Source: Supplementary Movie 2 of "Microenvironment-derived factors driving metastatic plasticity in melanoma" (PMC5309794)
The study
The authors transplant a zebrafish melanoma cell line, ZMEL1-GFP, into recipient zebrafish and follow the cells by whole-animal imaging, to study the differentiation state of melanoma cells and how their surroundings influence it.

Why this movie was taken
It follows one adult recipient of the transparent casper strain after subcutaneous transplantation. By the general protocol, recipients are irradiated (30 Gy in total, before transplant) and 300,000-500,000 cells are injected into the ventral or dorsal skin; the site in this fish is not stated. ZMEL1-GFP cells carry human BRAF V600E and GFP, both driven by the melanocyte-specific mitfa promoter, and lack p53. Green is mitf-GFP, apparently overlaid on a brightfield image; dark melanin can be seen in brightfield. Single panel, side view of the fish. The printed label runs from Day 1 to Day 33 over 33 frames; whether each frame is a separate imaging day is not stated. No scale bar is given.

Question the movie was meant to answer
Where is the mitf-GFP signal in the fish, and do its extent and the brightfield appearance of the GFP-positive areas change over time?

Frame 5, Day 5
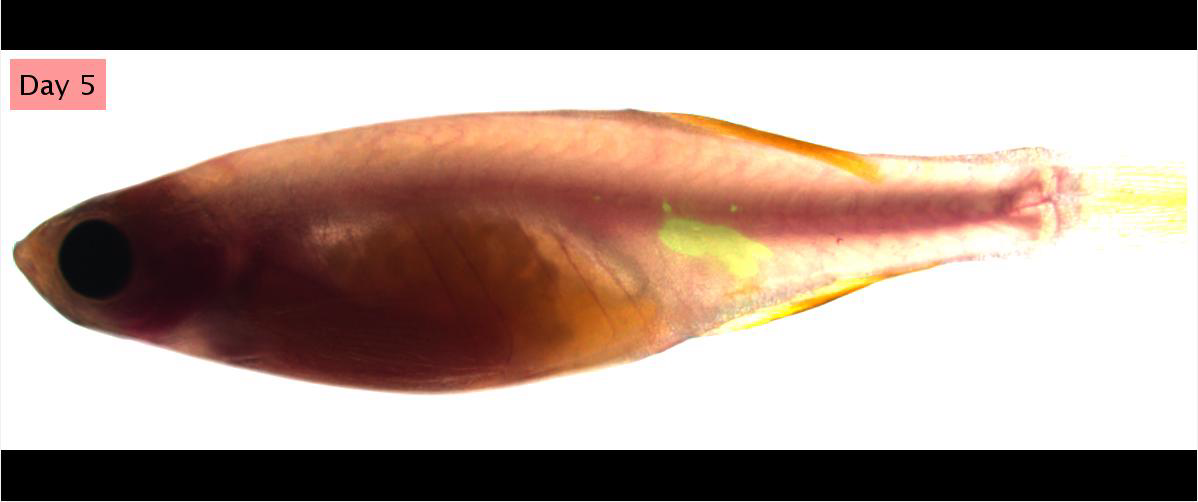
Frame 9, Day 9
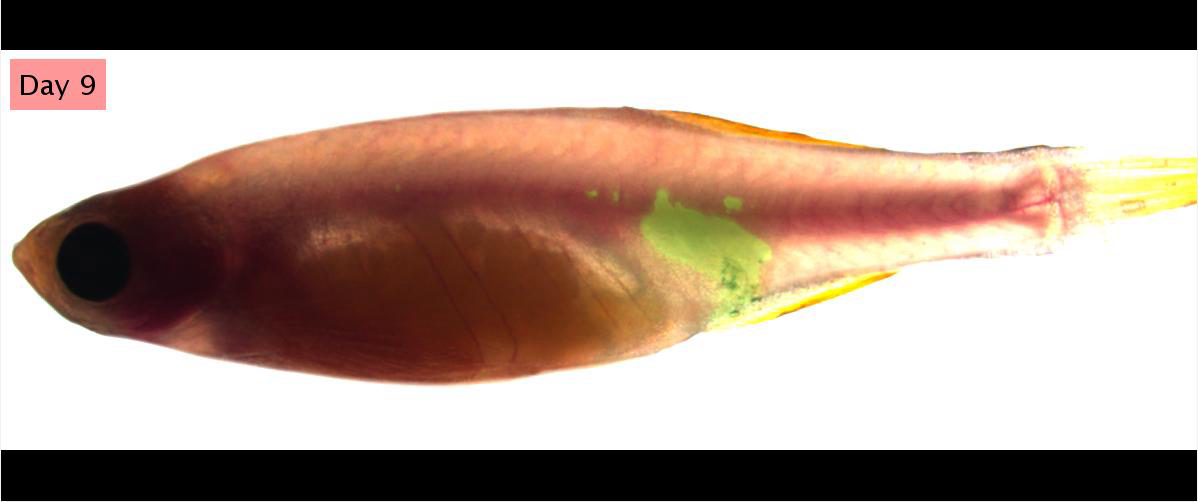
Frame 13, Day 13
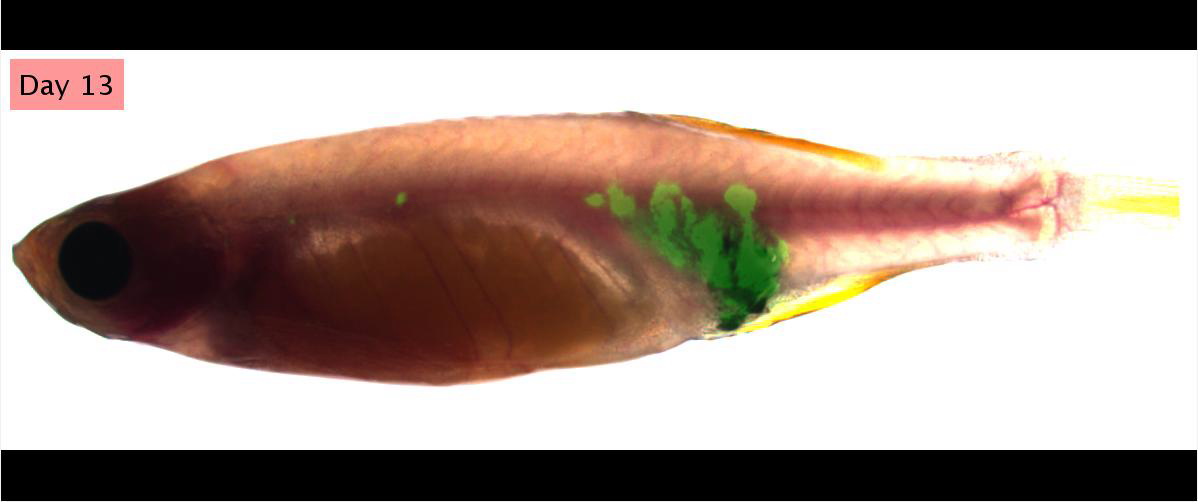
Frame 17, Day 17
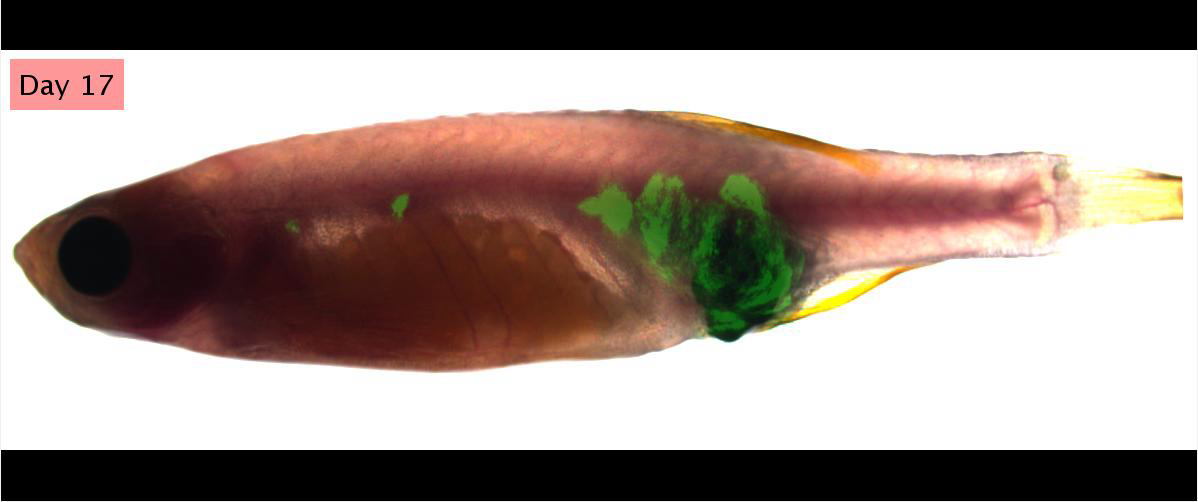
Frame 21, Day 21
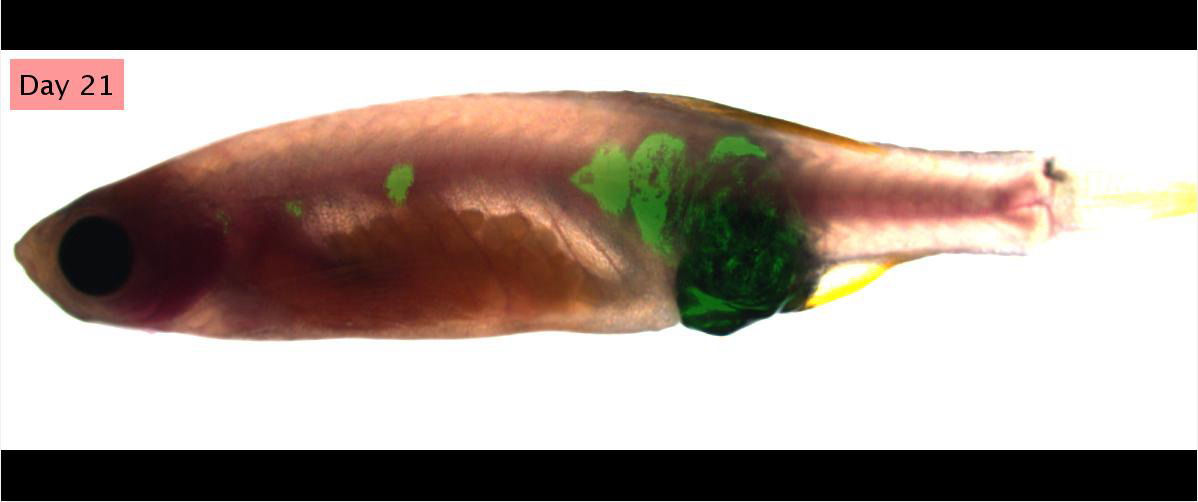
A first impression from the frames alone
Separate mitf-GFP deposits lie roughly on one body-axis line and appear progressively nearer the head. The near-spine satellites (from about Day 3), forward satellites (about Day 5), far-forward deposit (Days 8-9), second deposit (Days 11-13) and specks behind the gill (from Day 18) lie roughly along the spine or horizontal septum, each tending to appear nearer the head than the last. Random seeding through the circulation would not obviously give such an ordered line. Known structures on this line include the axial vessels, the kidney below the spine, the horizontal septum and the posterior lateral line nerve. Melanoma can follow nerves and the outsides of vessels in other settings, so stepwise guided spread is possible. Serial seeding of the kidney by blood, or tiny deposits crossing the detection limit in order of size, could look the same. The route is inferred, not seen.

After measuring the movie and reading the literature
Head-ward tumour order is only partial
In one fish, the first melanoma deposits did become visible in tail-to-head order near the spine, but three later ones appeared between them, above the line and at the tail base, so the movie gives no good evidence of step-by-step spread along a track.

The route of spread cannot be tested in this movie: it has one fish, no labelled vessels or nerves and no sections. What can be tested is the order of appearance, and it holds only in part.

The listed sequence is in the pixels. Satellites lie above the graft by Day 3 and further forward by Day 5-6. A far-forward deposit appears at Day 8-9, a second at Day 12-13 and specks behind the gill at Day 18. These seven sites are well ordered (Spearman -0.95) and within 9 pixels of a line. Only three are clearly remote from the graft.

Three further GFP sites of ten do not fit. One between the far-forward deposit and the graft is at noise level on Days 8-17, first clear at Day 20, and then faint and intermittent. It matches a pigment spot in Supplementary Movie 1. A dorsal patch develops from about Day 21-22, 50 pixels off the line. At the tail base, the opposite way, a dark body appears on Day 17 with green beside it by Day 25.

These weaken the trend rather than erase it. Nine forward sites still give -0.79 to -0.88. All ten give about -0.3 to -0.4 if the tail is dated by GFP, but about -0.6 if dated by its dark body. The sites were chosen by eye, so these values are descriptive.

Timing is fragile too. Green contrast in the graft itself rises steeply from Day 8 to Day 13, when the first forward deposits appear. Their growth rates differ threefold and back-extrapolate to contradictory dates.

Movie 1 matches this fish in outline and is probably its other flank, so it is not a replicate. Four deposits coincide in both views at Day 28; kidney is possible, but tissue is not identified.

The best reading is ordinary multifocal metastasis whose visible order partly reflects growth, depth and display (about 0.7). Blood as the route is inferred from work in which ZMEL1 injected into adult circulation made tumours in kidney, gills and skin. Vessel-surface migration is known in larvae; no trail is seen here.

The source paper shows these deposits, including the dorsal and tail ones, in Fig. 1a and calls them subcutaneous metastases; the passages read give no order. Many fish with labelled vessels, sensitive serial imaging and sections would decide it.

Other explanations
1. Local outgrowth for near sites plus distant seeding for the rest (refinement of the best reading, about 0.6). For: 4 satellites lie within ~150 px of the graft and later merge with it. Against: no cells resolved between them; would by itself explain part of the order. 
2. Kidney seeding, at least for D1/D2, about 0.3. For: 4 of 6 GFP sites in the forward trunk at Day 28 that were compared away from the graft (D1, D2, MID, gill; not UP; the sixth item is the Movie 1-only pigment spot) coincide in both movies, fitting near-midline or bilateral sites if the flanks differ; ZMEL1 kidney tumours are known. Against: source calls them subcutaneous; no section of this fish; flank identity is inferred from a dorsal mark seen only in Movie 1; checked at one day only. 
3. Guided stepwise spread on nerve, septum or vessel surface, about 0.1. For: early order, rough line, remaining forward correlation; such migration is described in larvae (PMC6041265). Against: 3 of 10 sites; gaps of ~70-200 px with no visible trail. 
4. Detection order alone, all seeded together, about 0.25. For: changing display and differing growth. Against: D1 fit starts near Day 10; MID onset is late although D1 was visible in the same frames. Not separable here. 
5. Imaging artefact, below 0.03: sites persist, and 4 have pigment counterparts in Movie 1. The dark tail body before green appears is less certain. 
Rivals overlap and do not sum to 1.

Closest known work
Nearest opened: PMC5613480: ZMEL1 in irradiated adult casper injected intravenously; GFP+ cells in gills and posterior right after injection, tumours at 14 days in kidney, skin, gills, heart, intestine, liver. Same line and host; differs in having no skin graft and no order of sites. 
PMC5309794 (source, opened): same deposits called metastases; order not analysed in passages read. 
PMC6041265 (opened): human melanoma lines migrating along outer vessel surfaces in larvae; same guided-spread idea, but other cells, age and scale, with labelled vessels. 
PMC9594150 and PMC6159240 (abstracts only): vessel-surface spread review; a human perineural case. 
What is left as new: only a partial order of first visibility in 1 fish, which is not a finding. Searches found no closer study; earlier Cancer Research work by the group, mentioned in the review file, was not found or read.

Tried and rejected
My first draft dated MID to Day 23-24 and said the head-ward correlation was lost. A direct test moved MID to about Day 20 (possibly Day 18), and re-running the correlations showed loss only if the tail is dated by GFP; both statements were narrowed. 
Local registration tracking worked for satellites, D1, D2, UP but drifted for MID, gill specks and tail; those were read from background-subtracted maps or direct views. A global green threshold missed small sites and caught edges. Early area segmentation failed. Growth back-extrapolation as a seeding date was rejected: D1 and D2 contradict. Movie 1 as a replicate was rejected. The tail body alone at Day 17 was not accepted as tumour; later green and Fig. 1a support it.

